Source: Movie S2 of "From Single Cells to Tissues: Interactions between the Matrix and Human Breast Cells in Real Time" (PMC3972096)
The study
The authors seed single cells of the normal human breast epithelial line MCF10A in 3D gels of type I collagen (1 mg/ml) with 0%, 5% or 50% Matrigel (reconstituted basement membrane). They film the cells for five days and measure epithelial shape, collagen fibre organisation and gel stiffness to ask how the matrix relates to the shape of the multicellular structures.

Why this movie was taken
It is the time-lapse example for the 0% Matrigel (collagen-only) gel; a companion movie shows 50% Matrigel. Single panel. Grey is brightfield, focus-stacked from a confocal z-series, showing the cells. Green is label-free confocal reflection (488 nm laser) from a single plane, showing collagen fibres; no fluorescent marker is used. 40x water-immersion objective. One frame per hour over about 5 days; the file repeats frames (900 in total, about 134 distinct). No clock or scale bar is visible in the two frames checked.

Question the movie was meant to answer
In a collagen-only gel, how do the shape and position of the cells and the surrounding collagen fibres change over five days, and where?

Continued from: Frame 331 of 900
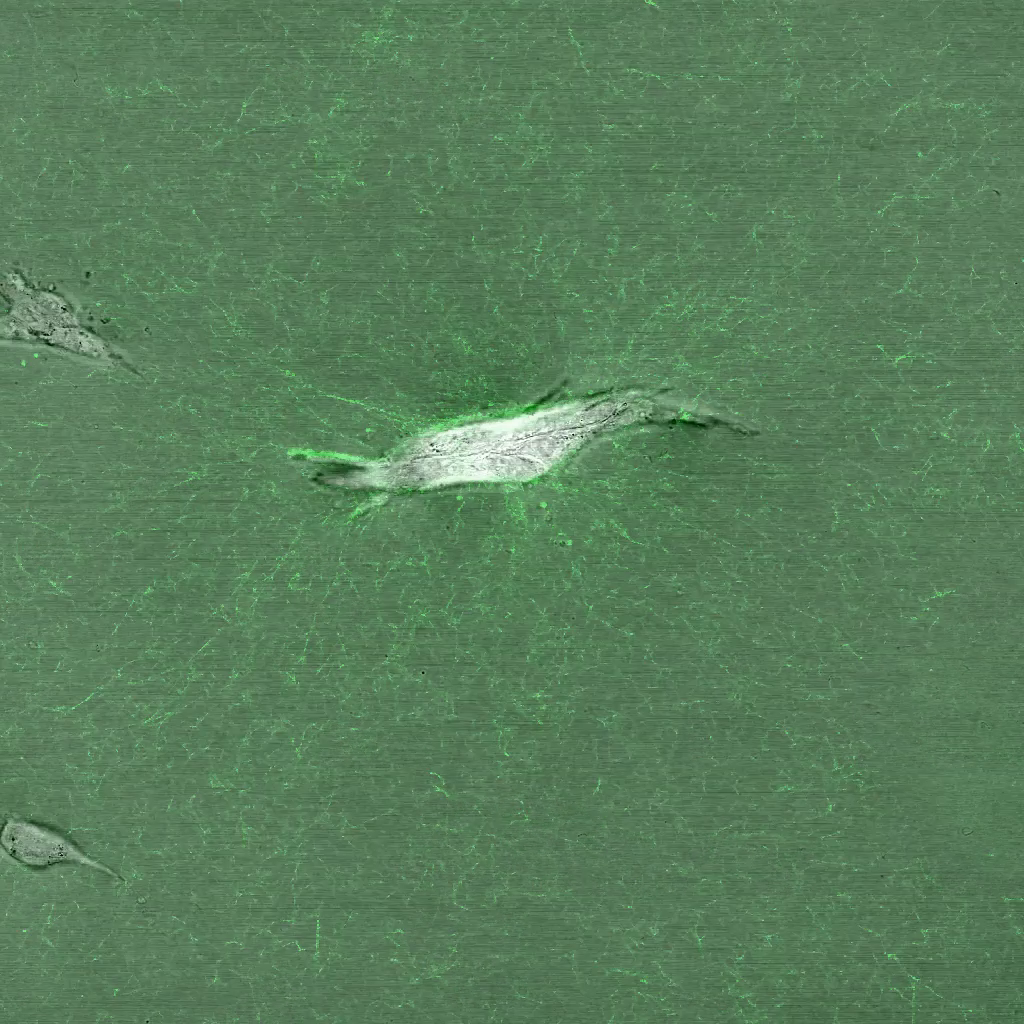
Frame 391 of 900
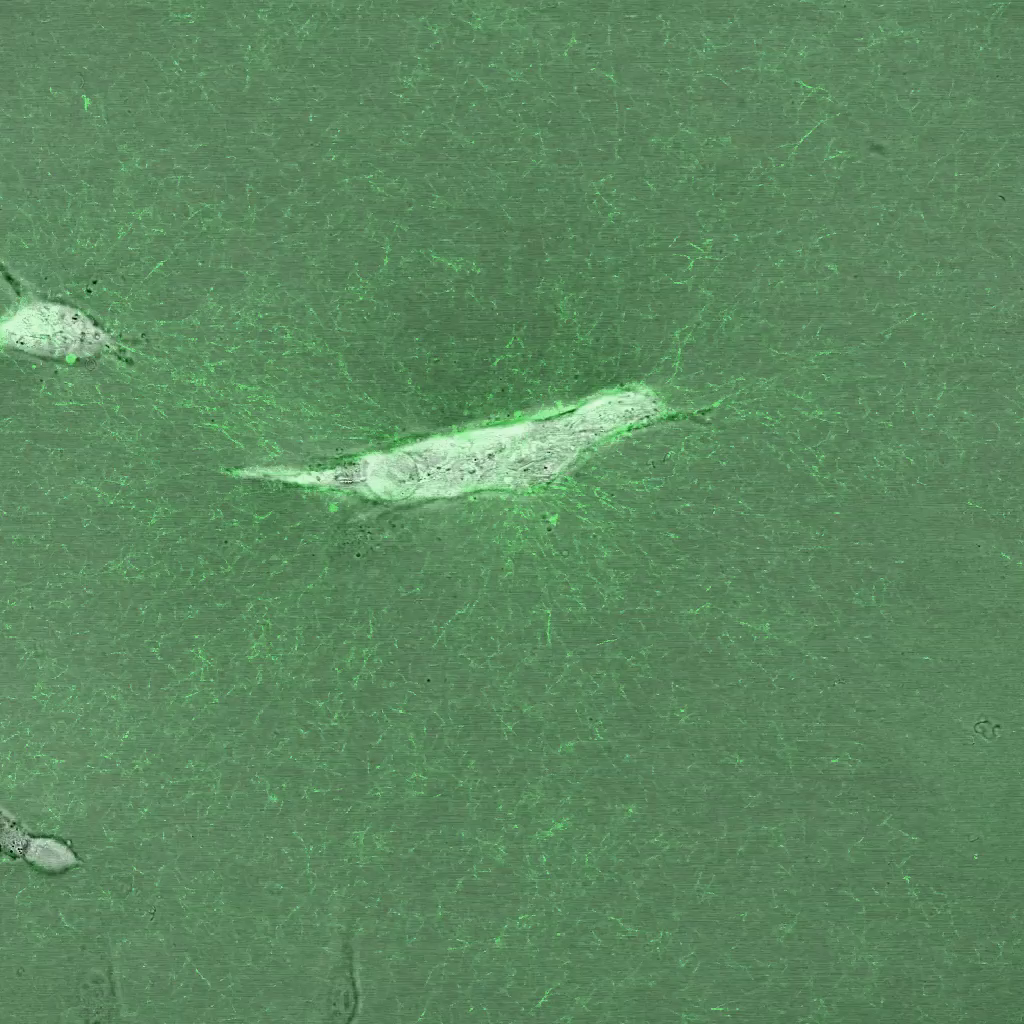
The central cord is redirecting its growth toward the edge structure, with collagen tension probably linking the two. Over four imaging intervals (about 4-8 hours), it first shortened as the thin, bent process at its far end withdrew. The forked tail then resolved into one tapered tip in line with bright collagen and now reaches further toward the edge structure. Fibre cover between the two has risen about fourfold, as expected if both pull on the same gel, although the reflection plane shifted repeatedly and probably contributes.

Collagen now lines most of the cord and still radiates from its lower flank, while a broad corner there appeared and smoothed away. Its trunk is thicker. A smooth, rounded compartment at the tail's base could be a cell rounding up, a nucleus or a vacuole, so division remains unproven.

The edge structure has become more compact but keeps processes. The lower cell lost its long process and now looks like two bodies joined at a narrow neck with a border between them, possibly daughters or a second cell arriving.

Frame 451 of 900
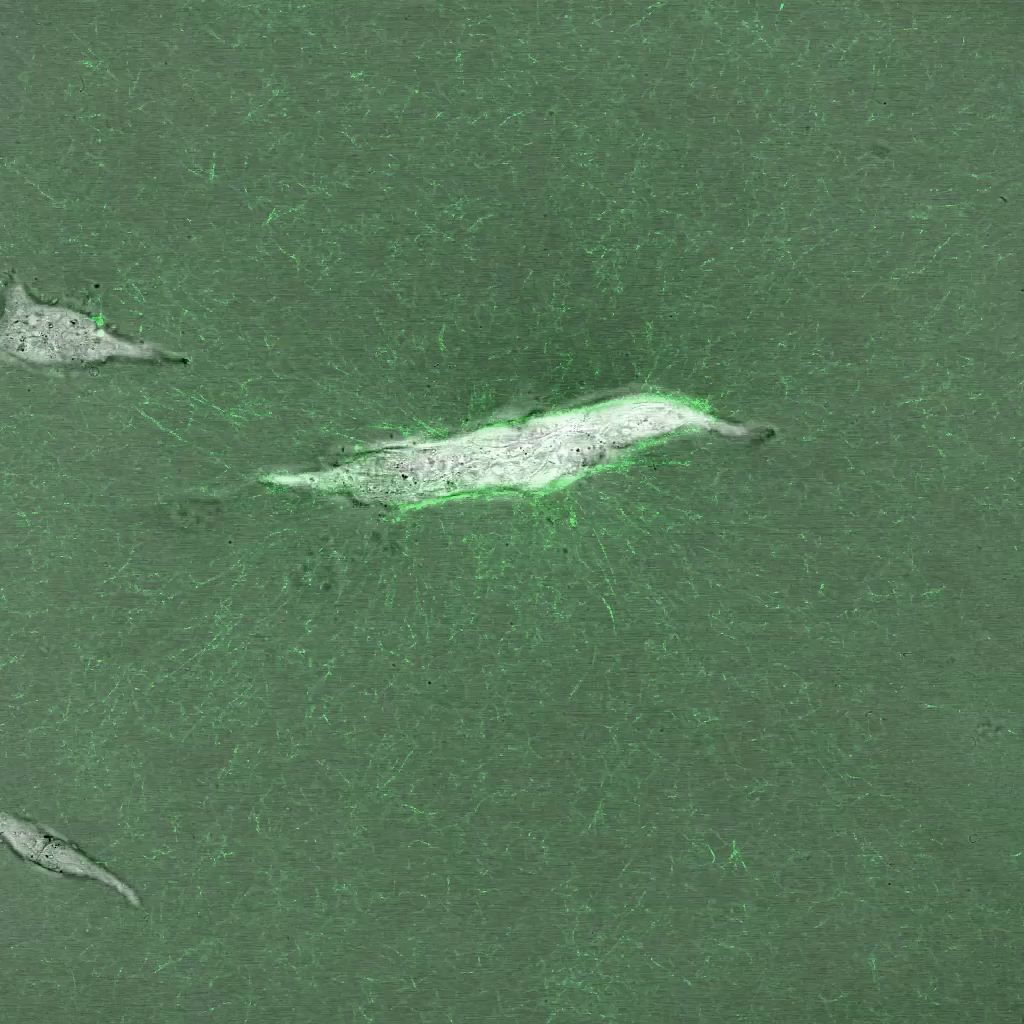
The cord is holding its tail toward the edge structure while its far end becomes active again, so growth is no longer confined to one end. Over four imaging intervals (about 4-8 hours), the tail's thin tip shortened and then extended again; a stage shift makes it look more withdrawn than it is. The far end replaced its thin process with forked prongs, then one stout protrusion, and overall length rose by up to a tenth. A lower spur also formed and smoothed away, yet fibres still radiate from that flank, so traction there continued or left lasting alignment. Collagen lines both sides, probably gathered by contraction.

The rounded compartment at the tail's base vanished, and another appeared briefly near the lower flank. Such short-lived rounding at separate sites fits mitosis in a multicellular cord better than a fixed nucleus, but no daughter separation is visible; vacuoles or focus remain possible.

The edge structure sent a thick process toward the cord, narrowing the gap. Fibres between them look about half as dense, but the gel layer being imaged changed and the view dimmed, so real loss is doubtful. The lower pair became one spindle with a long process; a dark line across it could be a cell-cell border.

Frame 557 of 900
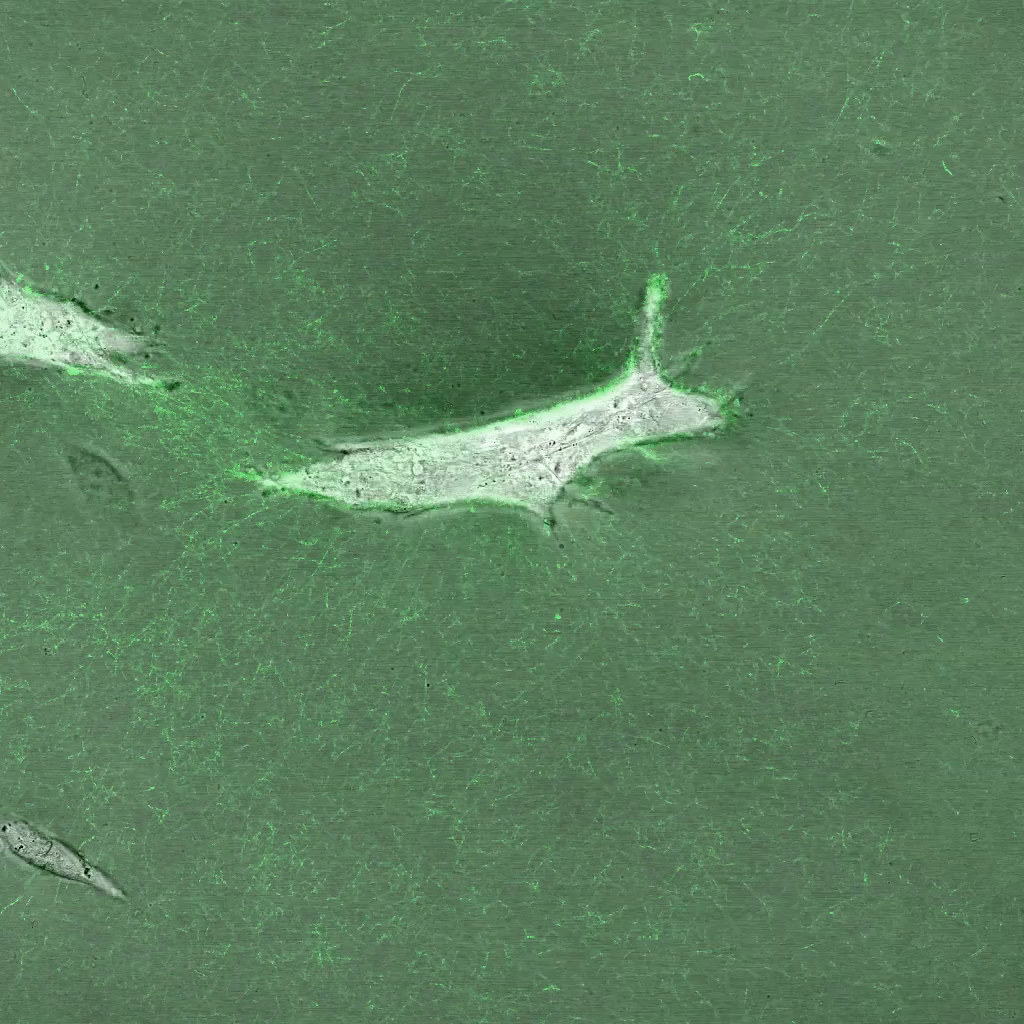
The cord has changed from a spindle into a branched structure, and its tail and the edge structure are now probably pulling on shared collagen. Over seven imaging intervals (about 7-14 hours), small prongs at the far end gave way to one dominant side branch, which lengthened, then shortened and thickened slightly in the last image. Collagen sheathes the branch and fibres fan from its tip, so it probably grips and gathers matrix as it protrudes. A lower spur also formed but has partly withdrawn, and radial fibres beneath it have faded; focus may contribute.

The edge structure briefly rounded, with a smooth body bulging at its inner end behind a sharp border, then re-extended with a larger body. Dense fibres now bridge the tips of the two structures without cell contact, so the earlier sparseness was temporary or, because the imaged layer changed, optical.

Two rounded bodies appeared at the tail, then one lay beneath it, and later both sites flattened. This strengthens the case for division, but large blebs or a passing cell would look similar. A blurred spindle cell now lies near the gap; its origin is unclear. The lower cell barely changed.

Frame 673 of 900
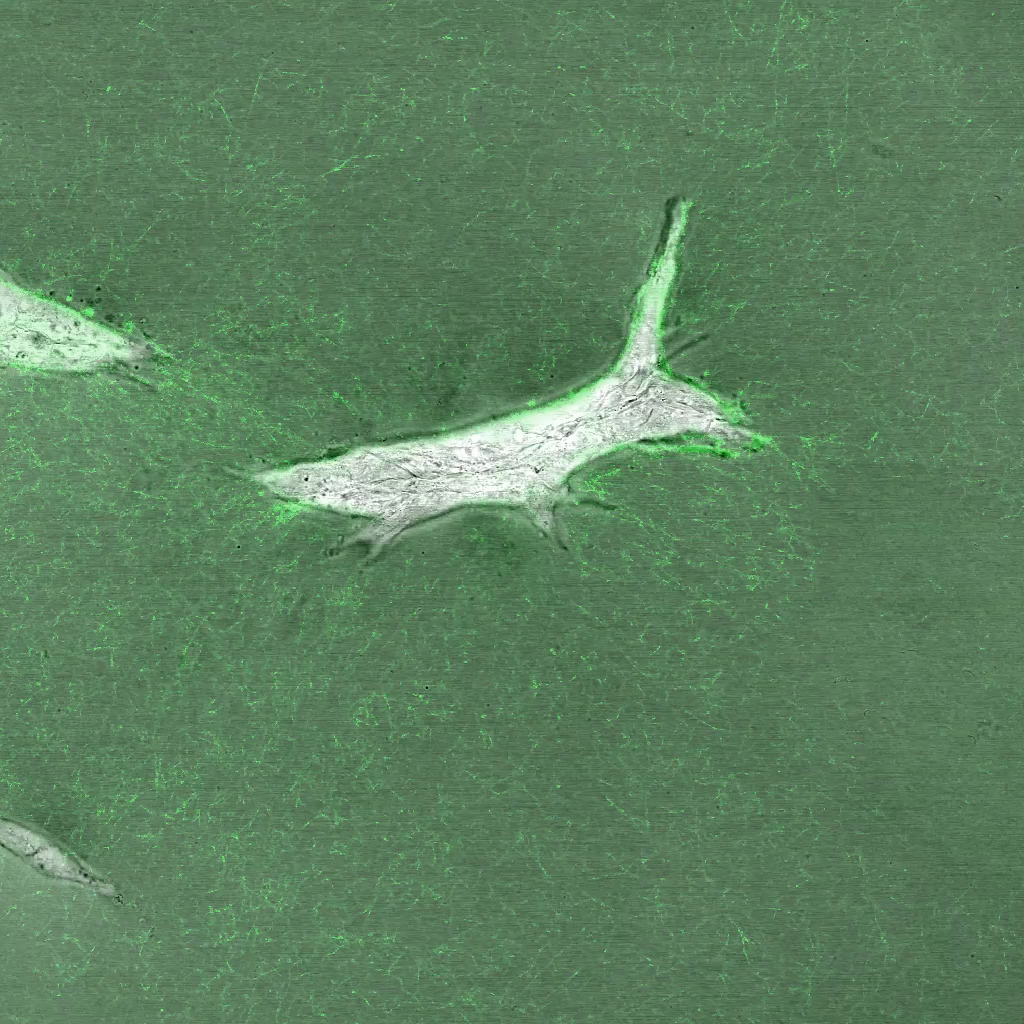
The cord is probably moving cells into its side branch, which now looks like collective outgrowth, not just a protrusion. Over seven imaging intervals (about 7-14 hours), the branch first lengthened, then its outer part swelled into a spindle while its base thinned almost to separation. This fits a leader cell pulling outward. The neck then refilled, and the branch grew to more than one and a half times its starting length on a broad base, suggesting cell-cell adhesion held and followers moved in, though one cell redistributing its volume is possible. Collagen sheaths the branch throughout.

A large round compartment briefly spanned the cord's middle with sharp curved borders, then vanished, again consistent with mitotic rounding; no daughters are resolved. The edge structure also briefly showed several rounded bodies, some ringed and possibly vacuoles, others bounded by sharp borders like cells.

A new spur formed near the tail and persisted beside the older one. Collagen gathered beneath the far end. The tail ended close to where it began, and fibre cover in the gap facing the edge structure did not fall, so the shared tension probably continued although the bundle looks more diffuse in the layers now imaged. Blurred cells passed through without visibly joining.

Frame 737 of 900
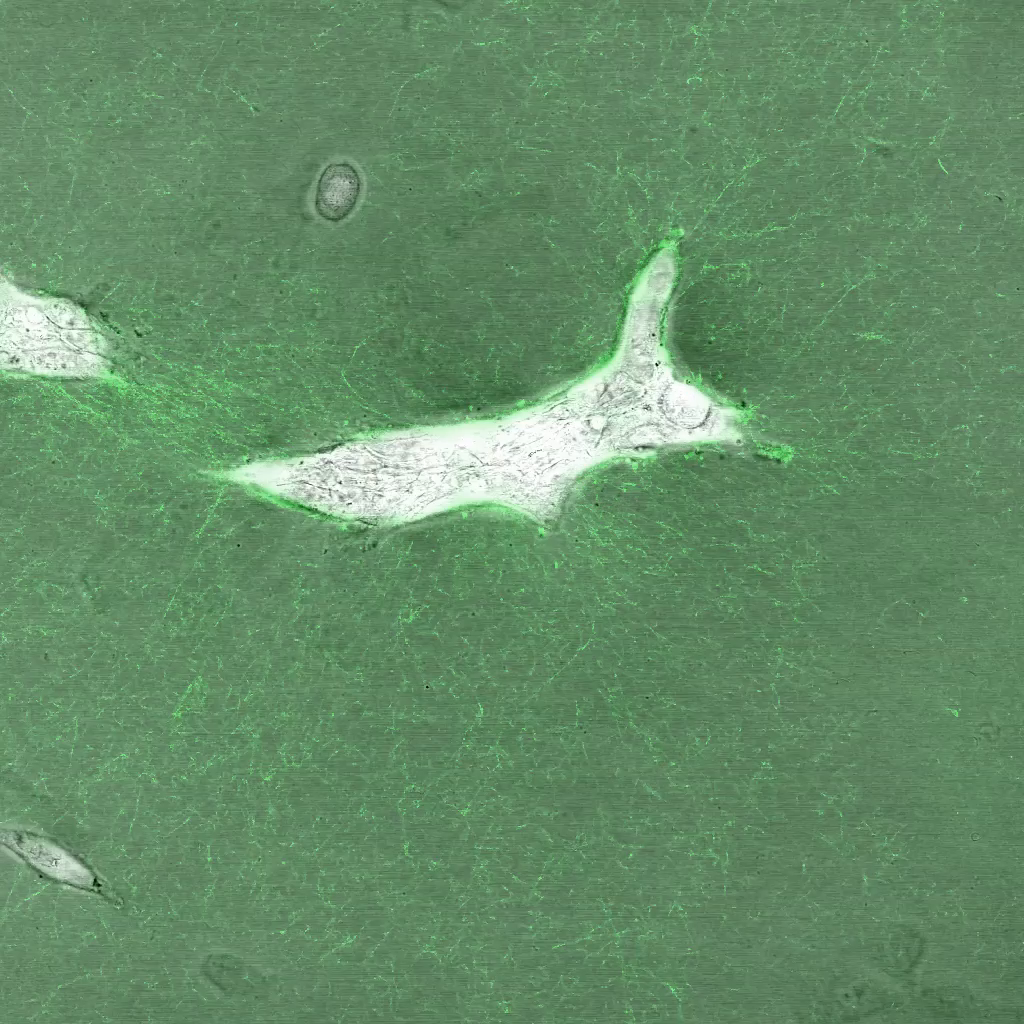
The cord has pruned its side protrusions and thickened what remains, probably by reeling in weakly held extensions while strengthening a few anchors. Over five imaging intervals (about 5-10 hours), the side branch lost about a quarter of its length, mostly early, and its slender shaft became a stout, blunt arm nearly half again as wide. Contraction and cells moving into it both fit, so the collective outgrowth I proposed is unproven and has at least stalled. Fibres fan from the branch tip, so it still pulls.

The spur nearest the tail withdrew; the other became a collagen-tipped corner. The far-end prong extended, then retracted, leaving a bright collagen strand beyond it. The tail advanced by about half a starting cell length while the edge structure drew back by a similar amount, with dense fibres still spanning the gap, as expected under shared tension.

Rounded compartments appeared mid-cord, near the tail, then at the far end. One had lines across it, suggesting a division plane, but daughters remain unresolved. Loose cells passed by, one briefly against the cord, without visibly joining or organising collagen.

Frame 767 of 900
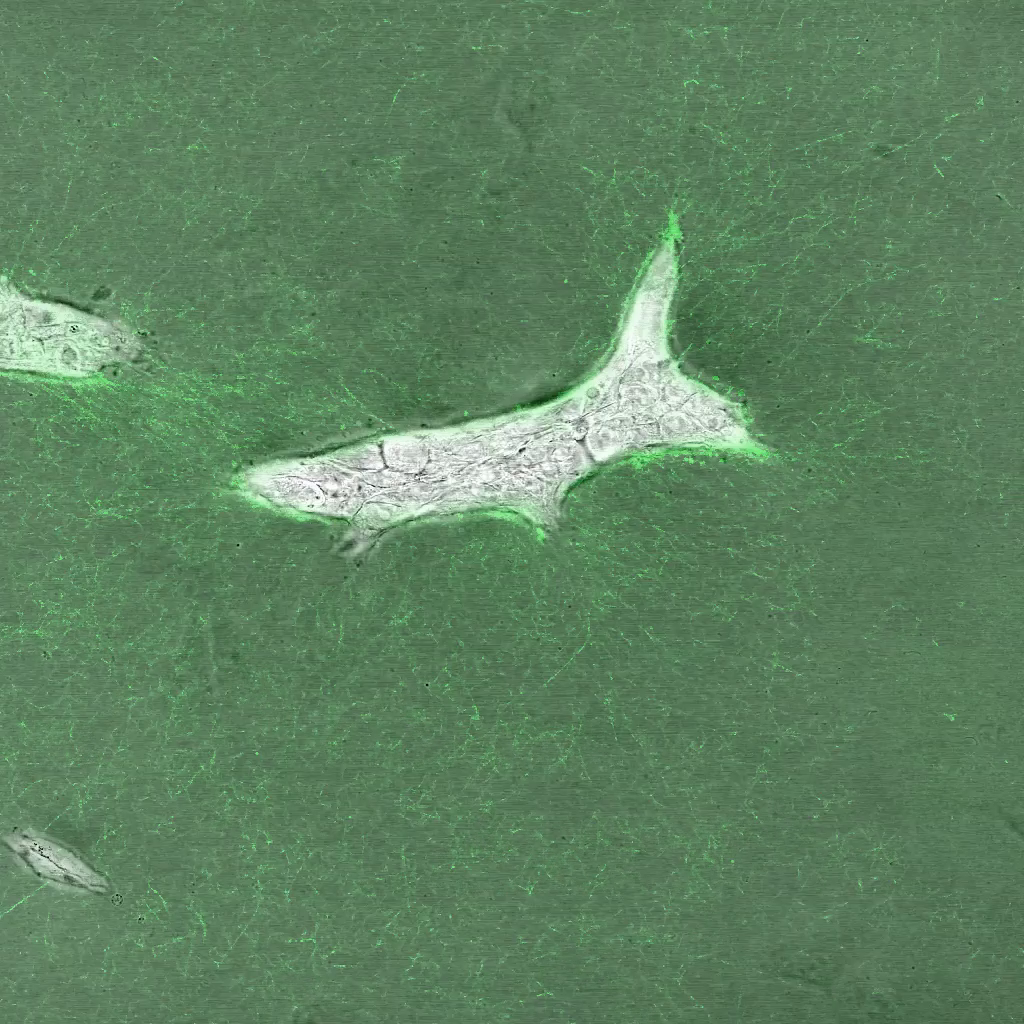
The cord now looks like a packed group of cells, which makes my single-cell alternative unlikely. Its interior changed in each of two imaging intervals (about 2-4 hours in all). First the rounded compartment at the far end vanished while two others appeared mid-cord, one of them grainy. These then disappeared, and several rounded outlines now crowd the branch base, with a dark border crossing part of the trunk nearby and another outlining a rounded body toward the tail. The borders could be cell-cell contacts, perhaps new ones after division, although no daughter pair can be traced and dimmer imaging also makes the interior easier to see.

The cord keeps shifting its anchors. The branch tapered to a point under a dense collagen tuft, and the far end filled out into a collagen-edged corner, so traction probably concentrated there. The tail blunted and retreated by about a third of a starting cell length as the edge structure advanced by a similar amount, the reverse of their previous shift, leaving oriented fibres between them. A new forked spur near the tail lacks bright collagen, so it may be weakly attached or outside the reflection plane.

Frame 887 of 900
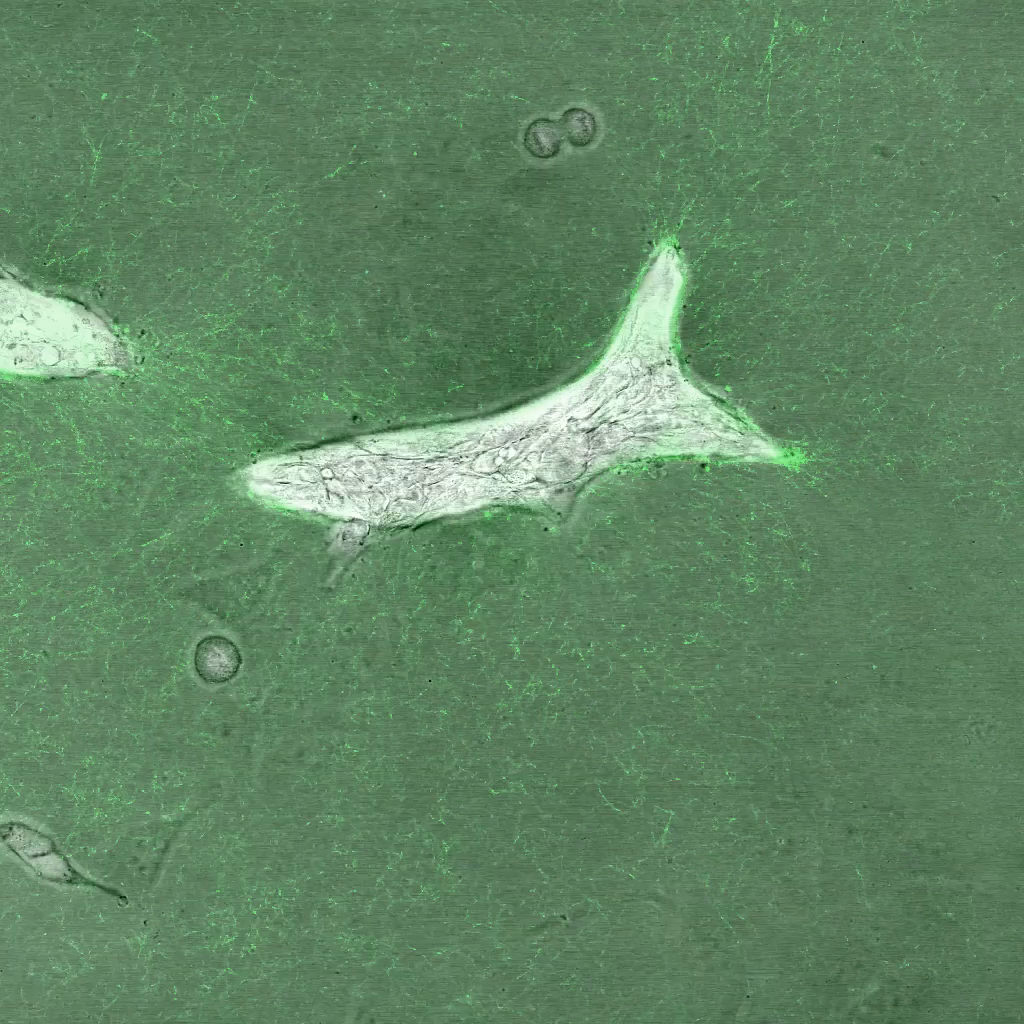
The cord is settling into a stable three-armed form while its cells remain active inside. Over eight imaging intervals (about 8-16 hours), the far-end corner extended at the start into a pointed arm with collagen at its tip, then varied only slightly. The branch shortened a little and thickened, and the tail held its place. Concave edges between collagen-capped tips suggest tension balanced across these anchors. Fibres still span the gap to the edge structure, yet the two did not make contact. The spur near the tail withdrew and later returned, ending as a small body with a process, possibly a cell leaving or joining.

Rounded compartments with sharp borders came and went near the branch base and mid-cord, probably mitoses, before lengthwise lines filled the trunk again. Outside it, a touching pair of equal round cells and a single round cell appear only in the last image. The pair resembles late division, although with no earlier image of it two cells meeting or drifting into focus is equally possible. The lower spindle still carries a cross-border, supporting two joined cells. The loose round cells show no local collagen gathering, so rounding probably accompanies weak matrix grip, or they lie at another depth.

